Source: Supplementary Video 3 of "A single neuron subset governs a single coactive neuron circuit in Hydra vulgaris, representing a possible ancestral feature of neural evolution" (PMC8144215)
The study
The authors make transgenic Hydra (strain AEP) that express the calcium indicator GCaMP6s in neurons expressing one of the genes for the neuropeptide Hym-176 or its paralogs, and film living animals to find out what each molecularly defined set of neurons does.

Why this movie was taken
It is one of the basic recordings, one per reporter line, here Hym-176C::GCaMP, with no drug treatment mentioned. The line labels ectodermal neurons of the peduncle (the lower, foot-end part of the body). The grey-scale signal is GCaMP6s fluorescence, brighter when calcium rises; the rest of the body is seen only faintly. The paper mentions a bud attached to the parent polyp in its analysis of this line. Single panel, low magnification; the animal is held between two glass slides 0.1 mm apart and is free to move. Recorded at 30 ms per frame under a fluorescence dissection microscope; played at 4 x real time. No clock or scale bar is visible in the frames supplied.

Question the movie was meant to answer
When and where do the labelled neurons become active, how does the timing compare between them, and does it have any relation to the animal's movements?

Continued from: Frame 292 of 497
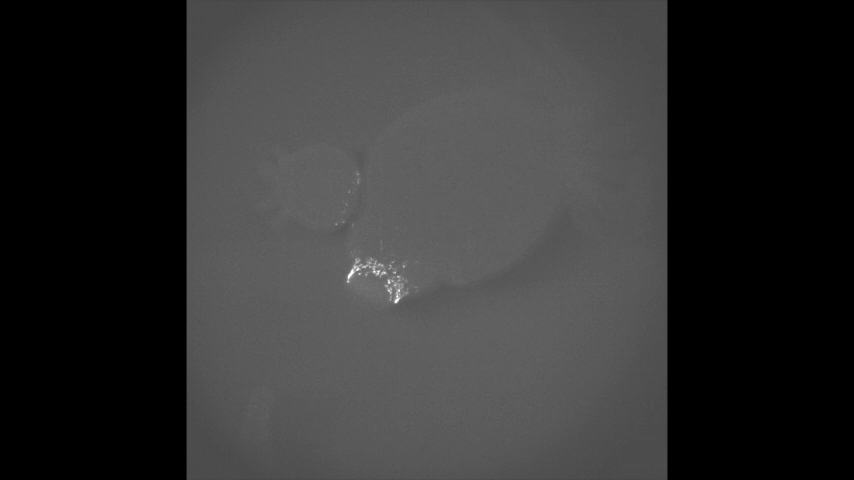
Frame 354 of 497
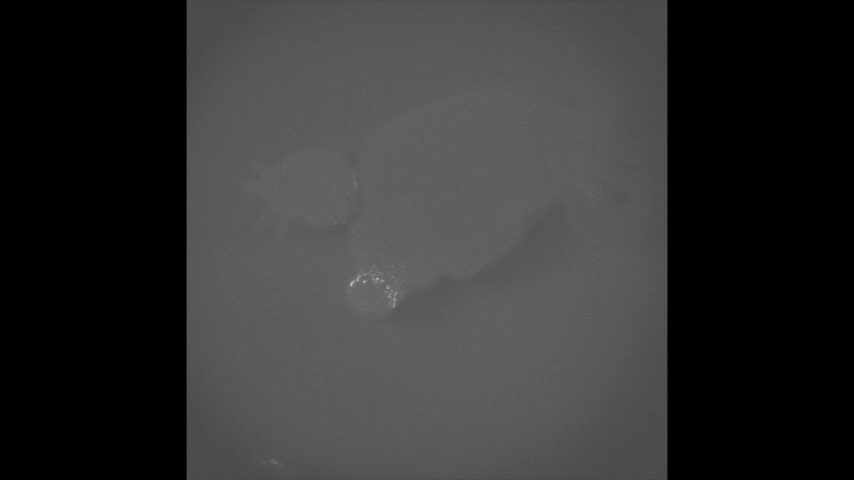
The parent's latest Hym-176C pulse fails to re-contract the peduncle, which weakens a simple "pulse equals shortening" rule. The ring stays bright briefly, then dims as a unit and its neurites vanish, with no further pulse. Its far edge pauses for a few frames after the pulse and its bud-facing edge slides more slowly, but both then keep moving away from the bud, and the foot tissue swells into a rounded knob. A lone pulse may brake relaxation slightly, yet be too little to shorten the body without a burst or the column's own contraction drive. The column also narrows from its globular shape, so relaxation has spread body-wide.

The bud's neurons brighten together about 13 frames after the parent's, when its ring has begun to fade, then weaken. The bud does not shorten either; its tentacles extend. This late response again suits loose coupling or separate pacemakers.

A separate labelled body at the field's edge, probably another polyp's peduncle, lights up as puncta two frames after the parent's pulse and then withdraws, with a further pulse during the withdrawal. The near-coincidence may be chance. There, calcium does precede shortening, supporting a context-dependent motor role.

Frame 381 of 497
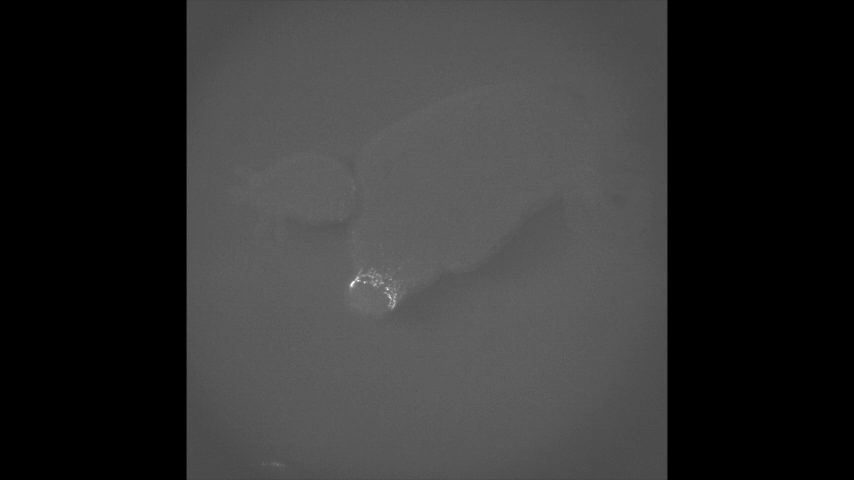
The parent's Hym-176C net fires another lone pulse while the animal continues to relax, and again no shortening follows. Calcium rises steeply around the whole peduncle ring, with fine processes lighting in the column above and along the wall toward the bud's attachment. It then decays gradually, with no further pulse. This pulse comes about 63 frames after the last, almost twice the gap before that one and four to six times the gaps at the height of the contraction, so the pacemaker has slowed progressively. Closely spaced pulses may be needed to build muscle tension, although loss of the body-wide contraction drive would also explain the missing response.

The slow slide of the ring almost stops around the pulse and resumes only sluggishly, as after earlier pulses during relaxation, so the pulse may briefly raise peduncle tone. The column meanwhile becomes narrower and more elongated.

The bud's neurons keep fading without answering this pulse, which further weakens the idea of obligatory relay from the parent. The bud lengthens into an oval as its head end extends, consistent with its own relaxation.

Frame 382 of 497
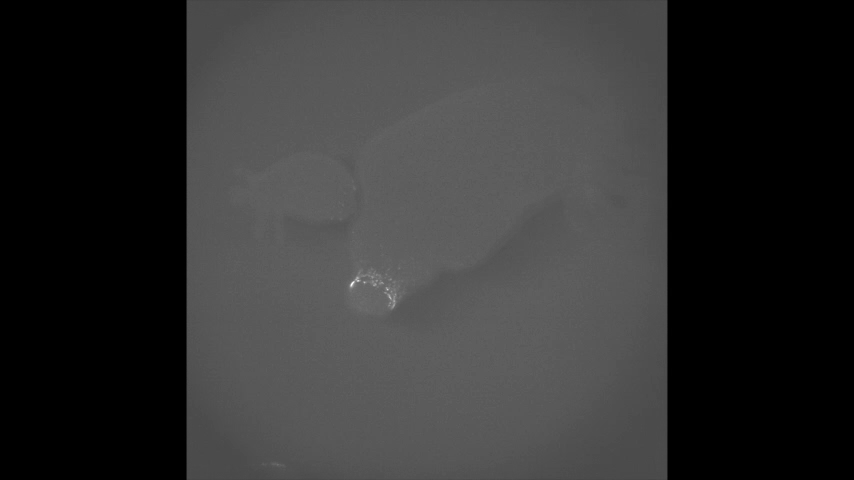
The parent's Hym-176C net continues its slow calcium decay and the bud's neurons stay quiet. The faint puncta at the bud's base stand out slightly better, but the parent's ring looks dimmer and the tissue's texture changes in the same step, so this is a change in picture sharpness rather than calcium. The bud has therefore still not answered the parent's latest pulse, although more frames have passed since that pulse than in any of its earlier delayed responses. That fits a bud pacemaker that has fallen silent on its own schedule rather than one the parent always triggers.

Neither the bud nor the parent's foot has visibly moved. One step, about a tenth of a second, is too short to show relaxation at its present slow pace.

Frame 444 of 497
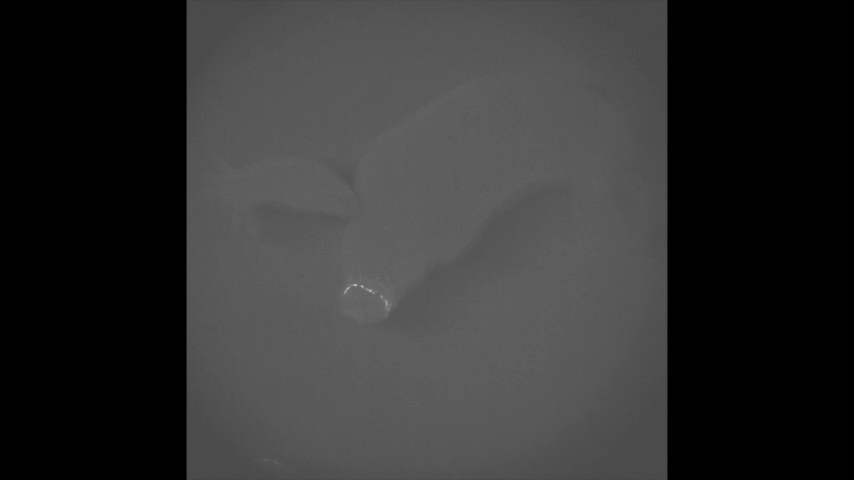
The parent's Hym-176C net falls quiet while the whole animal lengthens. Calcium declines throughout with no net-wide pulse. The scattered neurons above the ring fade first into a haze, leaving a thin row of bright cells where the peduncle meets the foot knob. The far side of this row becomes faintly visible around the knob, so it probably encircles the foot; a fold seen edge-on could add brightness, and those cells could hold more reporter or a higher resting calcium.

One short stretch of the row, on the side away from the bud, brightens abruptly and stays bright for some 20 frames while its neighbours do not. The change is too sudden for slow folding, so a local calcium rise in one or a few cells is more likely. Some of these cells can apparently act without recruiting the net.

The ring and foot slide slowly away from the bud's attachment, so the near-standstill in my earlier notes was only a pause. The column becomes narrower and longer, as expected if ectodermal muscle slackens and circular endodermal fibres help squeeze gut fluid along the tube.

The bud's faint puncta fade without firing, and it lengthens into a slim spindle with a tapering base.

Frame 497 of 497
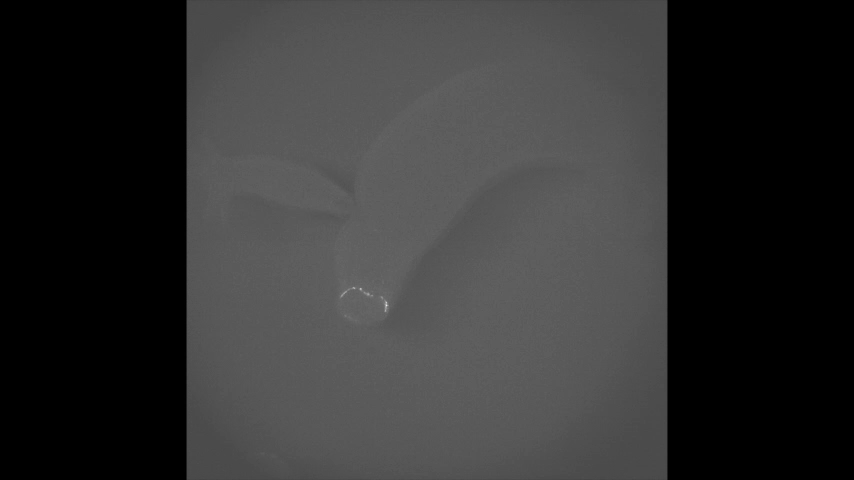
The parent and bud keep elongating while their Hym-176C neurons stay without a net-wide pulse. The parent's column narrows steadily and the indentation in its lower wall, opposite the bud, smooths into one continuous curve. The foot and neuron row barely move, so the added length probably goes mainly toward the faint head end. Relaxed ectodermal fibres, with circular endodermal fibres squeezing gut fluid along the tube, would explain this.

The row at the foot boundary remains visible and the puncta above it fade further. A small group of cells in the row, on the side away from the bud, brightens within a few frames midway and stays bright to the end, while the rest of the row does not change. As with the similar event in my last note, this looks like a local calcium rise rather than a net pulse. The bud thins and lengthens, its puncta no longer distinguishable.

Overall, each net fires synchronously, with loose timing between parent and bud. The parent's closely spaced pulses accompanied contraction, while widely spaced ones did not restore it. That correlation fits a motor role that depends on firing rate or body-wide drive, but does not establish causation.

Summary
Hydra shortens with lengthwise ectodermal muscle and lengthens as that muscle relaxes, probably helped by circular endodermal muscle squeezing gut fluid. The Hym-176C neurons form a net around the parent's peduncle and another at the bud's base. No clock is visible, so I give frame numbers; each frame is roughly 0.12 s.

From frames 1 to 91 the parent's neurons were dim, and its lower body lengthened. The bud's net fired first, at frame 81, then the parent's at frame 92. The parent's net fired 12 pulses in all: at about frames 92, 121, 141, 155, 171, 182, 198, 215, 236, 259, 292 and 355. The bud fired nine times, at about 81, 122, 151, 174, 194, 216, 238, 265 and 305. The column shortened to near-globular by about frame 200, when the parent's pulses were closest together, and the bud rounded up too. From about frame 226 the peduncle relaxed while pulses became rarer. By frame 497 parent and bud were elongated and quiet, apart from a bright row at the foot boundary.

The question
The movie answers this partly. Where is clear: in the parent, activity stays in the peduncle ring and its nearby neurites, and in the bud, in its base (frames 125, 155, 292). Timing is clear at this resolution: neurons within each net brighten together, but parent and bud are not locked. The bud led by 11 frames at first, was within about two frames of the parent near 122, 216 and 238, trailed by up to 13 frames at 305, and did not answer the pulse at 355. The relation to movement is partial. Foot movement started or quickened within about a frame of the pulses at 92, 121 and 141, but the pulses at 236, 259, 292 and 355 restored no shortening. At most they slowed the peduncle's lengthening for several frames. One contraction cannot establish that these neurons cause it.

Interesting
1. The parent's intervals ran from 29 frames down to 11 near full contraction, then out to 63 during relaxation. Muscle may sum closely spaced pulses, or may need the body-wide drive, since the unlabelled column also shortened. In other work Hym-176C peduncle neurons belong to the contraction-burst circuit, which also runs through the column (PMC11452936), so they may be its foot-end part. I am confident of the pattern, less so of the small braking effect, and not of the cause. Optogenetic pulses at set rates, or ablation of these neurons, would test it.

2. The bud's intervals shortened and lengthened in parallel with the parent's (about 41, then 20 to 23, then 40 frames) without one-to-one matching. Its net may be a separate pacemaker under a shared influence, such as stretch or a common conducted signal. My confidence is moderate, from nine bud pulses in one animal. Long recordings across bud stages, then after detachment or with gap-junction block, would test it.

3. A row of cells at the foot boundary stayed bright after the other neurons faded, and short stretches of it brightened alone near frames 406 and 466. Net-wide firing may therefore not be the only activity of these cells, although there were just two such events. Confocal imaging with a calcium-independent reference would separate local calcium rises from reporter level and tissue folding.

